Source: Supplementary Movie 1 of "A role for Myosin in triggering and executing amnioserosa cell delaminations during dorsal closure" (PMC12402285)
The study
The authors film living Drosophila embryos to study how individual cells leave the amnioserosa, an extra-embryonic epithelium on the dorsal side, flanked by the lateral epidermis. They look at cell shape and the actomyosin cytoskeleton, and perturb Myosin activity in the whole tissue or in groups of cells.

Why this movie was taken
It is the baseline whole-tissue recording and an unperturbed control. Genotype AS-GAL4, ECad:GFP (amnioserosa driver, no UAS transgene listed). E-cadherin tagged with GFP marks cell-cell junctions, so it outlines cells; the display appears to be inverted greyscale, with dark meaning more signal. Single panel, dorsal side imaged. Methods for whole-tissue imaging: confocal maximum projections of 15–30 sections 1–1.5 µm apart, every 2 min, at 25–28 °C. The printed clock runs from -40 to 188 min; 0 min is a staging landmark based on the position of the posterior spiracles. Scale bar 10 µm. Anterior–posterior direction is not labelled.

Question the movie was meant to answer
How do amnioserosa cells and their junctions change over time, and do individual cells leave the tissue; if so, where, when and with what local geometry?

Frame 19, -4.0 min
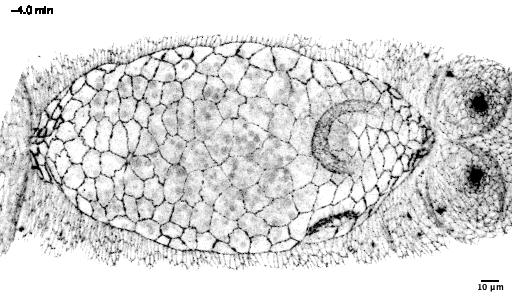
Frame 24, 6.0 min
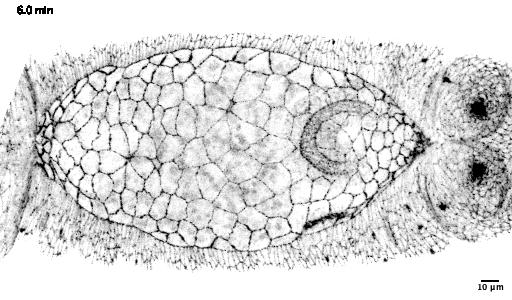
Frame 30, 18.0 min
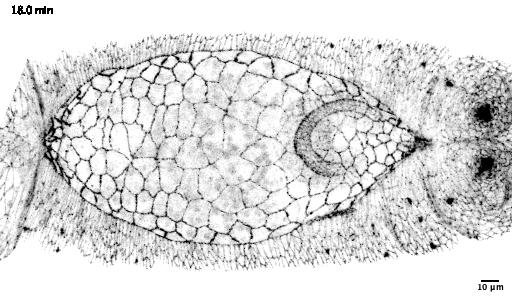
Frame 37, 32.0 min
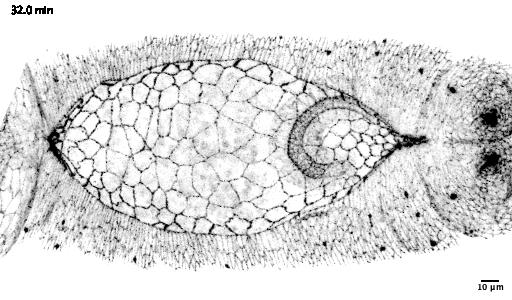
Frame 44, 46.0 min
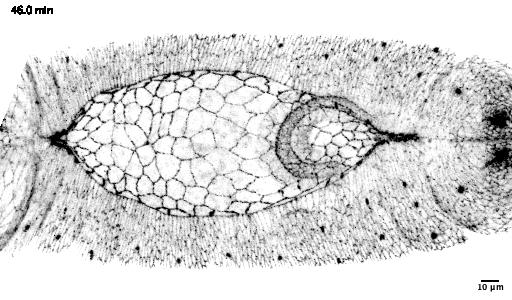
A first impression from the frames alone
Two closure geometries: rosette for compact apices, single new junction for elongated apices. Seen: compact apices end with neighbours meeting at an E-cadherin-rich point (about 0, 6, 10, 34, 62 min). Narrow apices elongated across the embryo close sideways so their long sides become one junction (two at about 22 min, one at 60 min). Inference: cell shape or tension anisotropy before extrusion may set whether neighbours seal to a point or a line, perhaps through a contractile ring versus contraction biased along one axis.

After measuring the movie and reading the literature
Most compact cells seal to points, elongated to lines
In the membrane covering a fly embryo's back, four of five compact cells that left the sheet ended as a point where neighbours met and three of three long thin cells ended as a line of contact, a pattern the authors already report and measure.

The amnioserosa loses a minority of its cells during dorsal closure. The question is what the neighbours do where a cell leaves. The first reader saw compact cells end in a point and slender cells end in a line.

The counter-evidence first. Of the reader's five compact cells, one, at about 62 min, left a short oblique seam rather than a clean point. Seven of eight events therefore fit. If that cell is counted as a line, aspect ratio no longer separates the endings significantly in this movie (two-sided p=0.14 early and 0.086 late). With the reader's classes p is 0.018, and without that cell 0.029. The outlines were mine, not blind, and automatic segmentation gave some conflicting values. The events are also a selection: Fig. 3A marks more leaving cells in this embryo.

The tendency is visible all the same. Four of five compact cells (first outline 1.16-1.39) shrank to a multi-way vertex. Three of three slender cells (1.87-3.59), all lying across the embryo, closed sideways, and their seams were still there 20-26 min later with no cell outline returning. In a second control embryo, two of two seam-ending cells were slender (2.27-3.14), although one seam then shortened toward a rosette. The point half of the rule could not be measured there. In the movie taken as the apoptosis-blocked embryo, no seam closure was seen in one patch.

The best reading is that shape predicts the ending as a tendency, with graded rather than discrete outcomes. Geometry as the cause, a narrow cell simply running out of width first, is inferred. Tissue tension that stretches the cells is a live alternative. The reader's mechanism, a ring in one mode and axis-biased contraction in the other, cannot be tested without Myosin, and the authors describe the same actomyosin dynamics in both modes.

The finding is in the source paper. The text says that anisotropic cells leave a new junction where longer sides fuse, and that shape seems to determine the geometry. Fig. 1A and 1B show both endings from this movie. Movie 1B is one of the reader's own 22-min cells. The Fig. S1 legend compares aspect ratio in 57 cells from five embryos, p=2.21e-11; its image could not be opened.

What is left is slight: one compact exception, one shortening seam, and a shared orientation in three cells. The finding is largely real, better supported in its source than by this movie, and scores low.

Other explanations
1. A different or polarised contraction in elongated cells. For: width is lost before length in 3 of 3. Against: the authors report the same actomyosin dynamics; they show examples, not a polarity measurement. About 15%.
2. Transverse tissue tension, or an earlier rosette, both stretches the cell and sets the seam. For: 3 of 3 line cells are transverse; L2 is a wedge pointing at R1. Untested: no ablation or tension data. About 30% as a contributor.
3. T1 exchange or fold with the cell still present. Against: at 3 of 3 line sites no cell outline reappears over the next 20-26 min; the authors present L1 as a delamination; PMC10775355 finds vanishing junctions only at ingression. No z data. About 3%.
4. Classification: 2 min sampling and projection, with point and line as ends of a range. For: R4 and the shortening seam. About 40% that the classes are not truly discrete; this does not remove the tendency.

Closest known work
PMC12402285 (opened; the source): same movie, same two endings, same shape inference, more cells and a test. Left over here: transverse orientation of 3 of 3 line cells, a compact exception (R4), and one seam that became rosette-like; I did not find these in the text or legends read.
PMC10775355 (opened, passages): no amnioserosa neighbour exchange except at ingression; no point-or-line distinction in those passages.
PMC9233712 (opened, passages): rounding during extrusion in notum and larval epidermis; no link from prior shape to final topology in those passages.
PMC10733383 (abstract only): constricting cells elongate neighbours in the Xenopus neural plate; bears on rival 2.
Meghana et al. 2011 (only in a reference list; not opened): a lead.

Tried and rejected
Automatic watershed tracking: a check failed on an attribute name; the rerun split cells and jumped identity, so hand outlines were used and its conflicting values are listed. The cells at (105-113,105) were tried as the second 22-min line and rejected, as both persist to f37. My first draft said 8 of 8 with no counter-example and that neighbours near R1 equally stretched do not leave; the first is withdrawn after a check and the second was never measured. Opening the supplement images failed. A rosette-cell AR in the second control could not be measured. Searches for earlier point-or-line reports found none beyond the source.

